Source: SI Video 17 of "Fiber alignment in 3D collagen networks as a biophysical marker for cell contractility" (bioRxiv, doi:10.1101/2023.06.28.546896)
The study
The authors embed cells in 3D fibrous gels, image the fibers around them, and measure local fiber orientation and density alongside the forces the cells exert.

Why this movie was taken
It is a time-lapse of two neighbouring primary human hepatic stellate cells in a collagen type I gel (1.0 mg/ml is stated for the companion single-cell movie). No drug treatment is mentioned. It is a single panel, a 3D rendering of an image stack seen obliquely inside a white wireframe box. Green is the segmented cell (Yen threshold), probably from calcein stain; brown is collagen fibers, ridge-filtered (Sato) to bring out fiber structure. Collagen is probably imaged by second harmonic generation, but this is not stated for this movie. Opacity of both follows signal intensity through a sigmoidal function, so weak signal looks transparent. Frames are about 30 min apart; the printed clock (h:min:s), with imaging starting after 7 h of culture in collagen, runs from 7:00:00 to 20:03:40. No scale bar.

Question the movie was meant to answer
What happens to the two cells and to the collagen around and between them over time, if anything?

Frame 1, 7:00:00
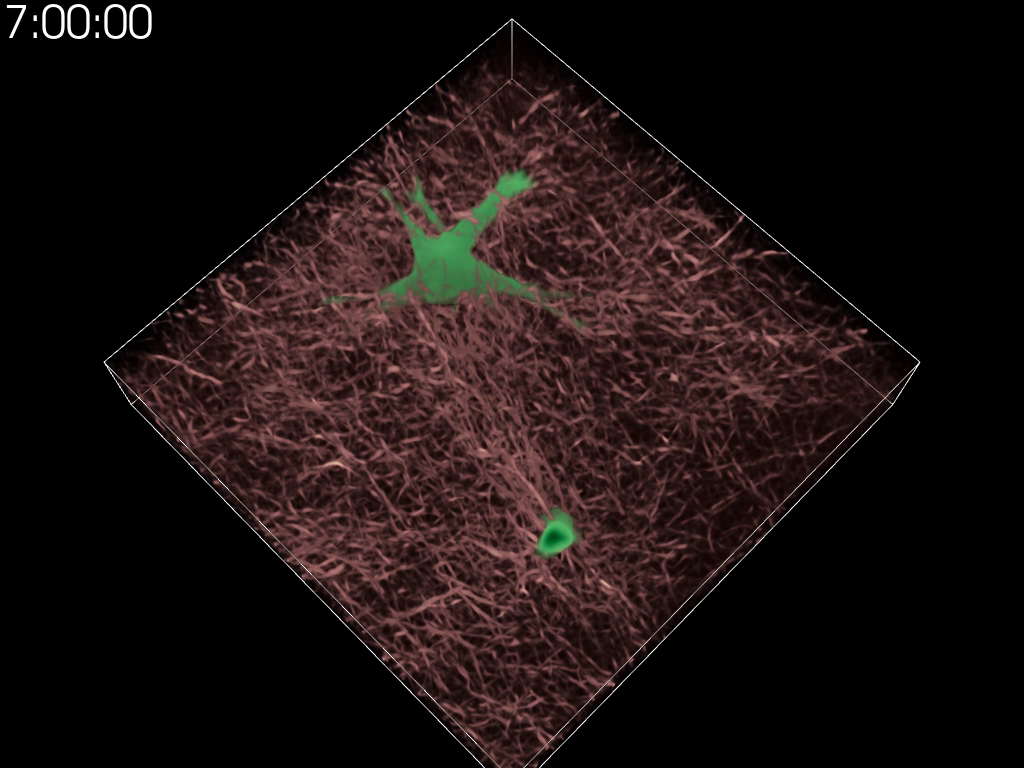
Hepatic stellate cells are the liver's collagen-producing, contractile pericytes. Once activated, they become myofibroblast-like, and in other work their actomyosin pulls on collagen through integrin adhesions at the protrusion tips. Collagen I fibers buckle easily under compression but stiffen and align under tension, so a contracting cell can draw fibers into radial tracts that carry force much farther than a linear elastic gel would. Two cells pulling toward each other should reinforce the fibers between them, and the movie tests whether that link grows and whether the cells respond to it.

After 7 h in the gel, the system is already mechanically engaged. The larger cell has spread into a star, with several tapering arms anchored in the matrix and one broad arm ending in a frayed tip, as expected of a cell gripping fibers. Its neighbour appears small and compact, though its dark, open-looking centre suggests the imaged volume cuts through it, so part of it may lie outside. Between them, collagen already forms a denser band aligned along the cell–cell axis and converging on the smaller cell, while fibers farther away point in mixed directions. This band probably records traction exerted before imaging began, but a single frame cannot show which cell pulled or whether tension persists.

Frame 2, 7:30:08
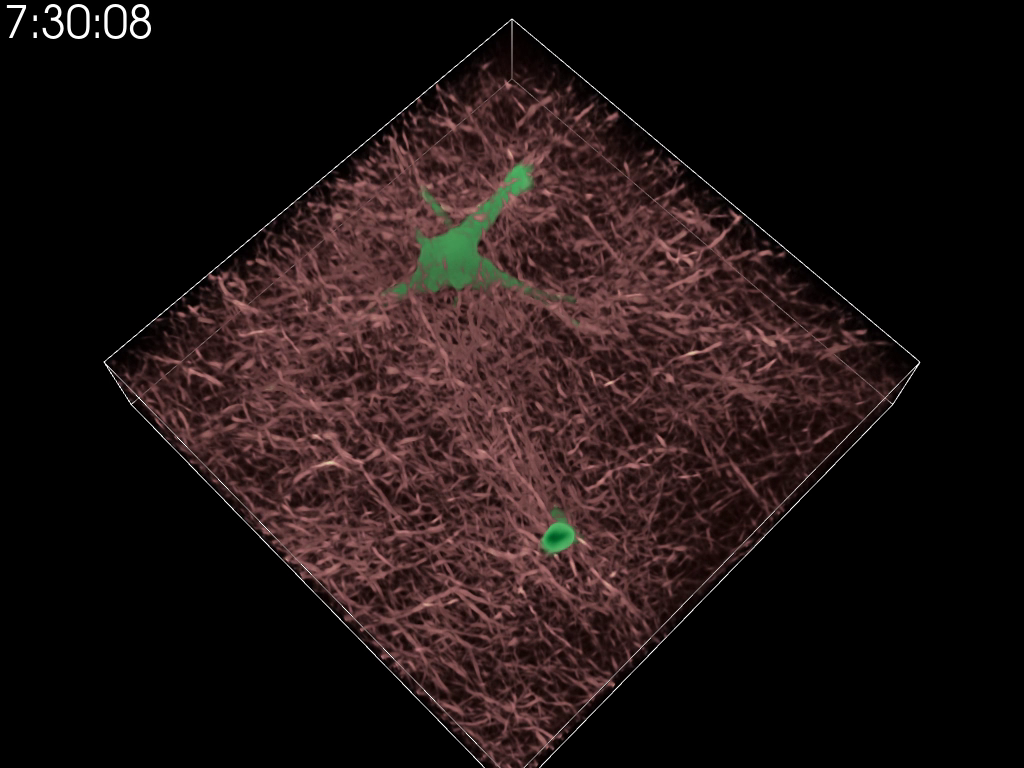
The larger stellate cell is remodelling its set of anchors, keeping some arms and withdrawing others. Of the two slender arms on the side away from its neighbour, one has shrunk to a stub, and the sideways arm opposite the long tapering one has shortened markedly. The broad arm persists and its tip reaches slightly farther. Its body edge facing the neighbour has drawn back a little. Probably weaker integrin adhesions let go while actomyosin keeps loading the better-anchored arms; however, thresholding could also drop thin, dim processes, so some of the shortening may be overstated.

The neighbour stays in place, slightly rounder, with its small extension toward the larger cell reduced. The collagen band between them persists in nearly the same position, with fibers fanning out where they meet the larger cell. Losing arms has thus not visibly relaxed the link, which fits either sustained tension or fibers that have become lastingly rearranged.

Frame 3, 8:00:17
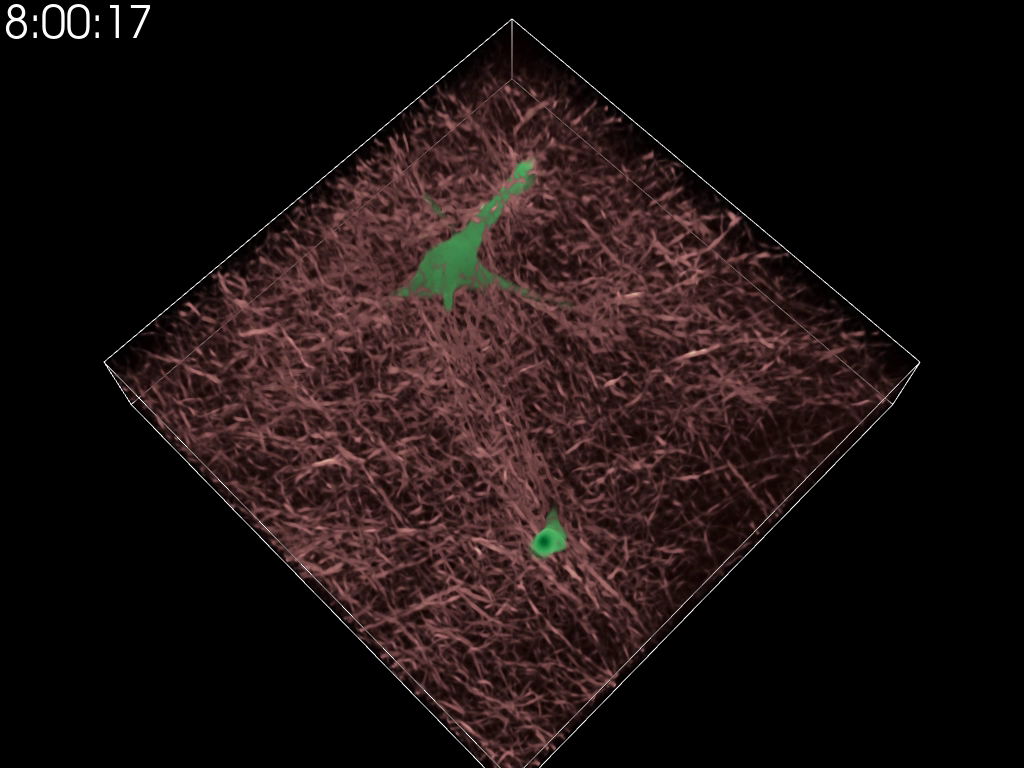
Both stellate cells now have a process directed along the collagen band that joins them. The larger cell has pushed a short, blunt prong from the edge facing its neighbour into the spot where the fibers converge, reversing that edge's slight retreat. It has also lost the stub on its far side, its other slender arm has faded to a fragment, and its body and broad arm have narrowed. The cell is becoming more spindle-shaped, probably as weaker adhesions release and contraction is carried by fewer anchors.

The smaller cell's extension is clearer and more tapered. Its tip has barely moved while the rounded body shifted slightly back and sideways, so the process may have been drawn out from a held tip rather than grown forward.

Between the cells, the band keeps about the same density, width and degree of alignment, while the matrix on both flanks creeps toward it by roughly 1% of the cell–cell distance. That fits pulling that is still going on, and the aligned fibers may guide the new prong, though which came first is unclear.

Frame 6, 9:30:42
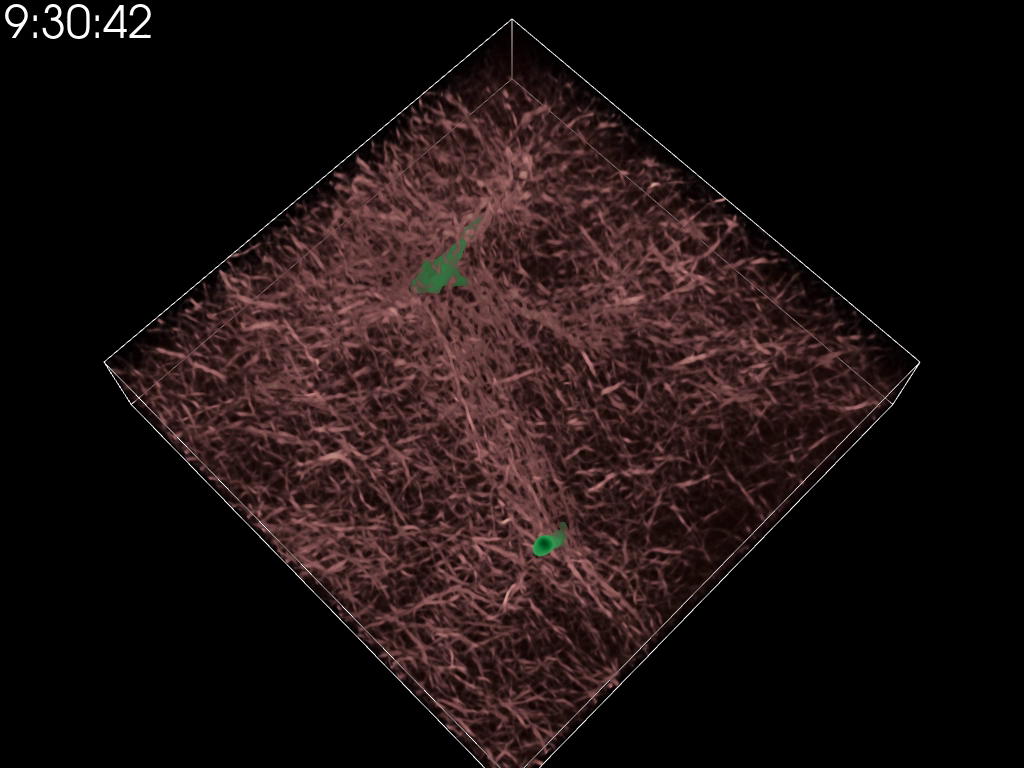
The matrix between the two stellate cells is being gathered in. Since 8:00 the collagen on both sides has moved toward the band, closing by about 3% of the cell–cell distance, and the band has become denser, most clearly where it meets the larger cell. Some fibers now form long, continuous strands from that cell's body to its neighbour. Overall density is only back to about its 7:00 level and alignment has not risen, so contraction is feeding an existing tract rather than building a new one. Aligned fibers also extend beyond the smaller cell, which suggests that it is loaded too.

The larger cell appears to lose its neighbour-facing prong, its sideways arm and the outer part of its broad arm, mostly in one abrupt step between about 8:30 and 9:00. The smaller cell's outline halves in the same step, and both dim. A shared drop in detected signal is therefore more likely than simultaneous retraction, and the true extent of the arms is unknown here.

Dense collagen remains along the broad arm's former path, with a knot of fibers at its old tip. Either a faint arm still holds it, or the cell has left compacted matrix behind.

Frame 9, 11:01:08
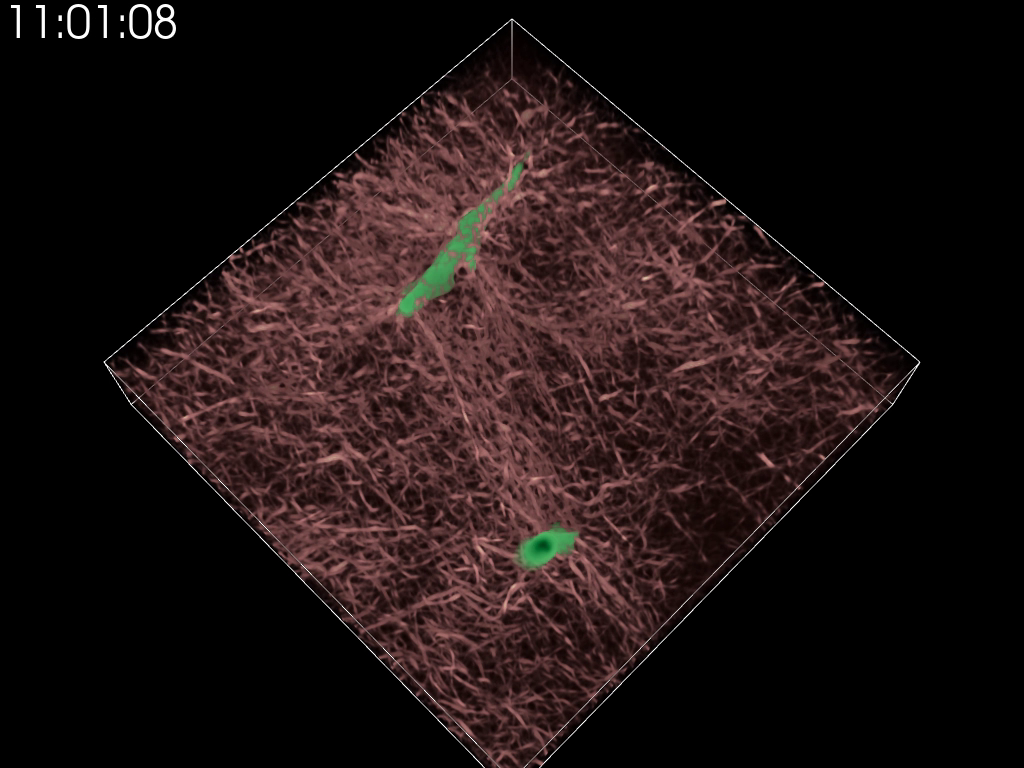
The larger stellate cell is polarising into a spindle, and its long axis runs across the collagen link rather than along it. A new blunt process has grown from the end opposite the broad arm and persists across successive time points. Meanwhile the side prong, seen around 10:00 angled partly toward the neighbour's side, has shrunk to fragments. Probably two opposed anchors now carry most of the actomyosin tension, while side adhesions release.

The broad arm reaches the dense fiber knot again, in both time points when the cells are well detected, so the cell likely never let go of it. Both cells swell and shrink together between time points, which points to signal or threshold changes rather than contraction pulses.

The smaller cell stays in place, though its short process now points more sideways. The matrix on the side of the long tapering arm continues to move toward the link. The link's long left-hand strand persists and the band is no denser, while its fibers have become less well aligned close to the smaller cell. Collagen alignment elsewhere is thus outlasting changes in the protrusions, through residual tension or lasting rearrangement.

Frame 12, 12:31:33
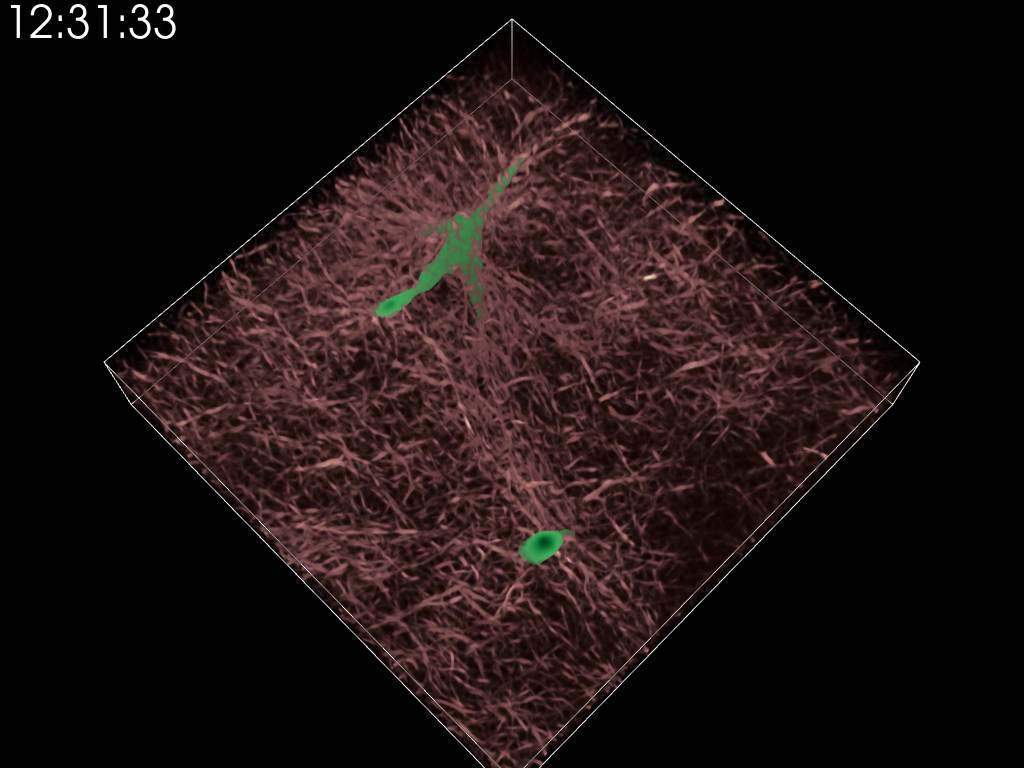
The larger stellate cell is re-engaging the collagen link. A slender process now runs from its mid-body into the aligned fibers toward the neighbour, where only a ragged bump was visible before. Most of it appears between 12:01 and 12:31, without the smaller cell enlarging as it does in the shared signal swings, such as the brief fading of both cells at 11:31. Some outgrowth is therefore likely, although the process is faint and broken. Aligned fibers probably guide it by contact and offer taut anchorage for integrin adhesions.

The blunt process has also lengthened, and its swollen tip now sits on a narrow neck, while the arm at the other end persists. The spindle I described was thus a passing stage, and the cell now has three main arms.

The neighbour stays in place and looks rounder, its sideways process reduced to a nub. The collagen band persists without clear thickening, so the visible change in engagement is mainly on the larger cell's side.

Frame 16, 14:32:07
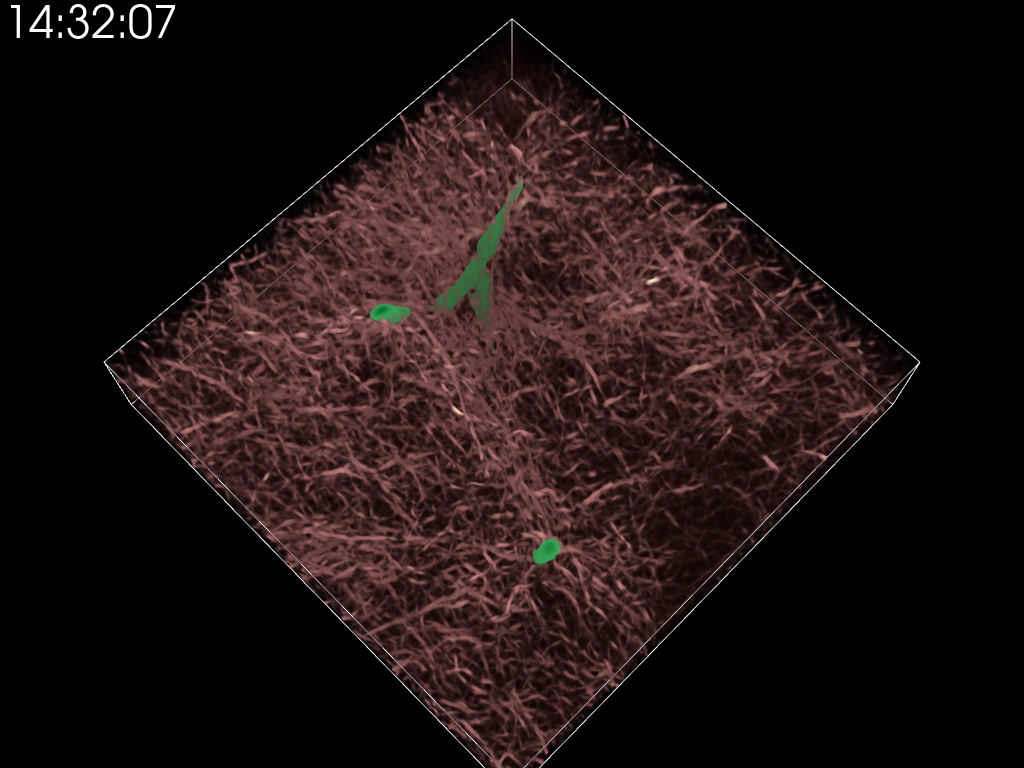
The larger stellate cell is breaking up and rebuilding its leading side. The neck of its blunt process thins into beads by 13:01 as the swollen tip shifts outward, and the tip stands alone by 13:31 while the stump recoils beside a small collagen-poor pocket. From 14:01 a broad new arm grows back from the stump toward that body, which enlarges and lengthens toward the arm. Tension probably stretched the neck until it snapped or became too thin to detect. The tip's dark core suggests that it sits at the face of the imaged volume, so the neck could also have passed outside it, or the tip could belong to a third cell.

The process toward the neighbour lengthens until 13:31, then becomes a shorter, thicker prong with only faint fragments ahead. The cell body narrows and shifts that way, probably pulled by these forward anchors as the rear arm shortens.

The neighbour's visible outline falls to less than half, yet it stays put. Beside it the collagen fibers lose about half of their alignment with the cell–cell axis and the band thins somewhat, although one long strand persists. The neighbour's end of the link is thus slackening or being rearranged, which would fit weaker pull there, though tension is not measured.

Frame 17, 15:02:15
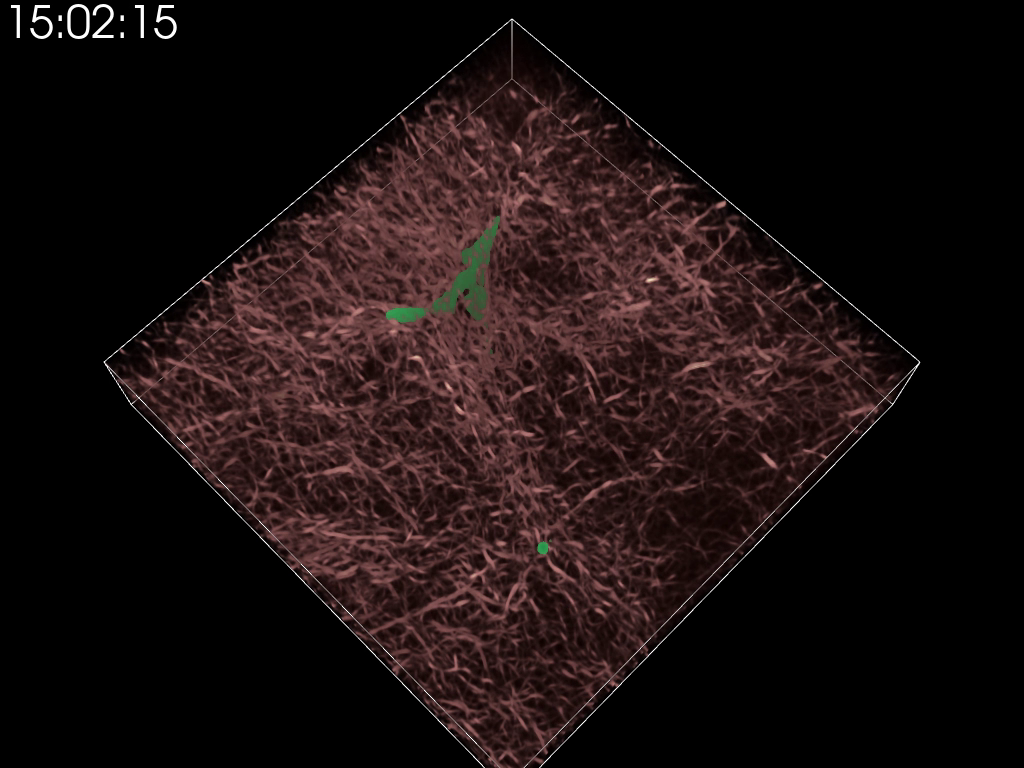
The larger stellate cell is drawing itself together toward its leading side. Its rear arm shortens markedly at the tip, and a lump appears along that arm, probably where retracting cytoplasm gathers as rear adhesions let go under actomyosin pull. The detached body slides toward the regrowing arm until the two nearly touch, while nearby landmark fibers hold still, so this is not whole-gel drift. An unresolved tether reeling in the old tip would explain it, although a third cell migrating toward the arm would look similar. The prong facing the neighbour holds its length, with faint fragments still ahead of it.

The neighbour shrinks abruptly to a small dot at almost the same site. The larger cell becomes patchier without a comparable loss, so signal dimming alone is a poor explanation; the neighbour has more likely left the imaged depth or rounded up. The collagen band still spans the gap, but its long strand looks less continuous, so tension may be easing or the imaged depth changing.

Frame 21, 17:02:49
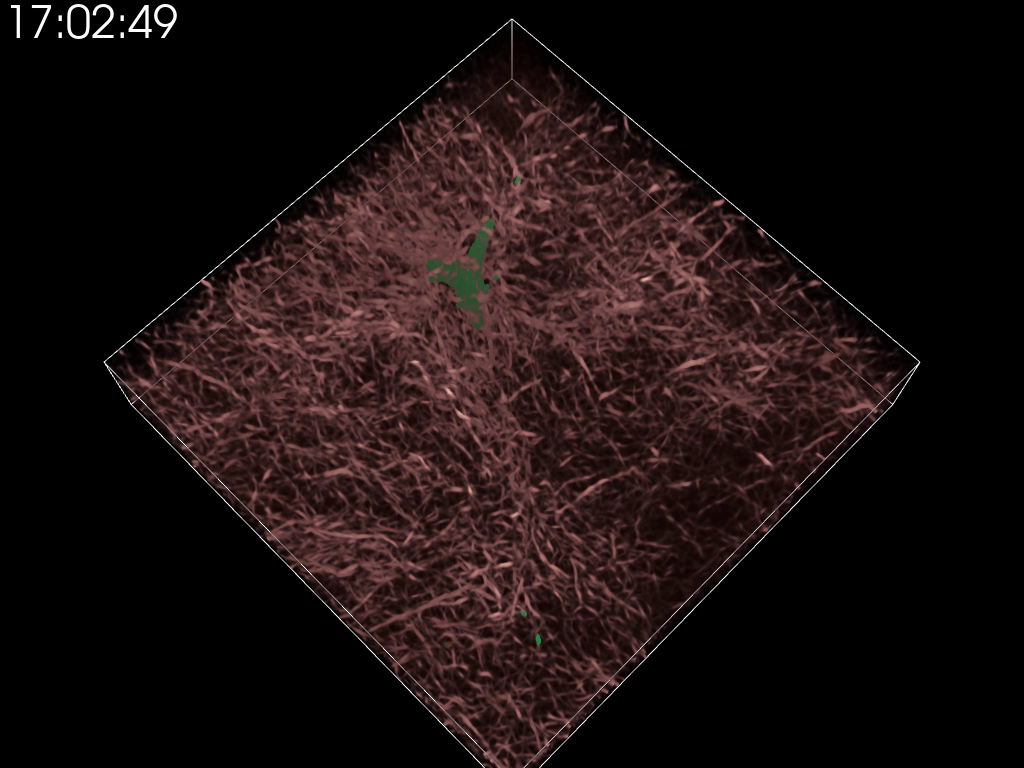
The larger stellate cell rejoins its detached tip, then pulls that whole arm in. By 15:32 arm and body form one continuous curved process, and by 16:02 it has gone, leaving a compact spindle. This supports the tether reading over a third cell, although overlap in depth could mimic the joining. The prong into the collagen link outlasts this and reaches a little farther by 16:32, while a broad new side process appears by 17:02. The cell is thus still exchanging anchors while keeping the one facing the link.

The neighbour is probably leaving the imaged volume: it briefly reappears as an angular shape, breaks into fragments and almost vanishes by 16:32, which argues against simple rounding. At 17:02 two specks lie well beyond its old site, farther from the larger cell; they may be its processes or debris.

The link weakens at that end. Near the neighbour's old site the band is less dense, and its fibers have little common direction along the old axis, while some now run past the site toward the specks. Fibers on both flanks keep their pattern even as those around and beyond the neighbour rearrange, so the change is mostly local. It fits a traction centre that has moved or let go, more than a shift of the whole stack. Near the larger cell the fibers remain aligned.

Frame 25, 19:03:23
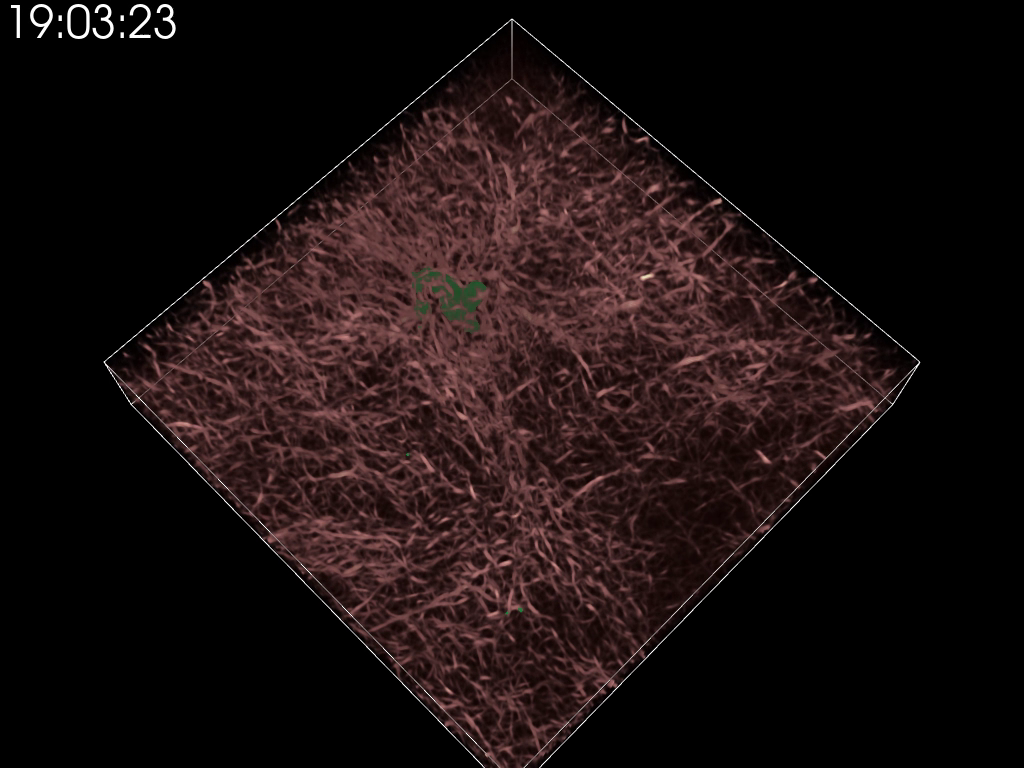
The larger stellate cell is finishing its rear retraction and shifting its spread edge sideways. The arm pointing away from its neighbour shortens steadily, from a full arm at 17:02 to a stub by 18:03, and then merges into the body by 18:33. A speck just beyond its tip moves inward with it before vanishing, which suggests a thin trailing end being reeled in by actomyosin as rear adhesions release. Meanwhile the side process widens and curves back toward the link, giving a hooked outline. Its hollow, patchy interior could mean a gap between two extensions, or a thin sheet falling below threshold as signal weakens.

The short prong facing the link stays almost in place. Collagen in the withdrawn arm's path is still dense but only weakly aligned. The link is at its faintest around 18:00 and recovers slightly by 19:03, with its best-ordered fibers now at both ends and little order in the middle. A remnant of the tract thus survives without a visible arm on it, through lasting rearrangement or residual tension.

The neighbour shows no body. A small arc of labelled material sits about a quarter of the old cell–cell distance beyond its former site from 17:32, and fibers run into it, so something may still hold the matrix there. By 19:03 only traces of it remain.

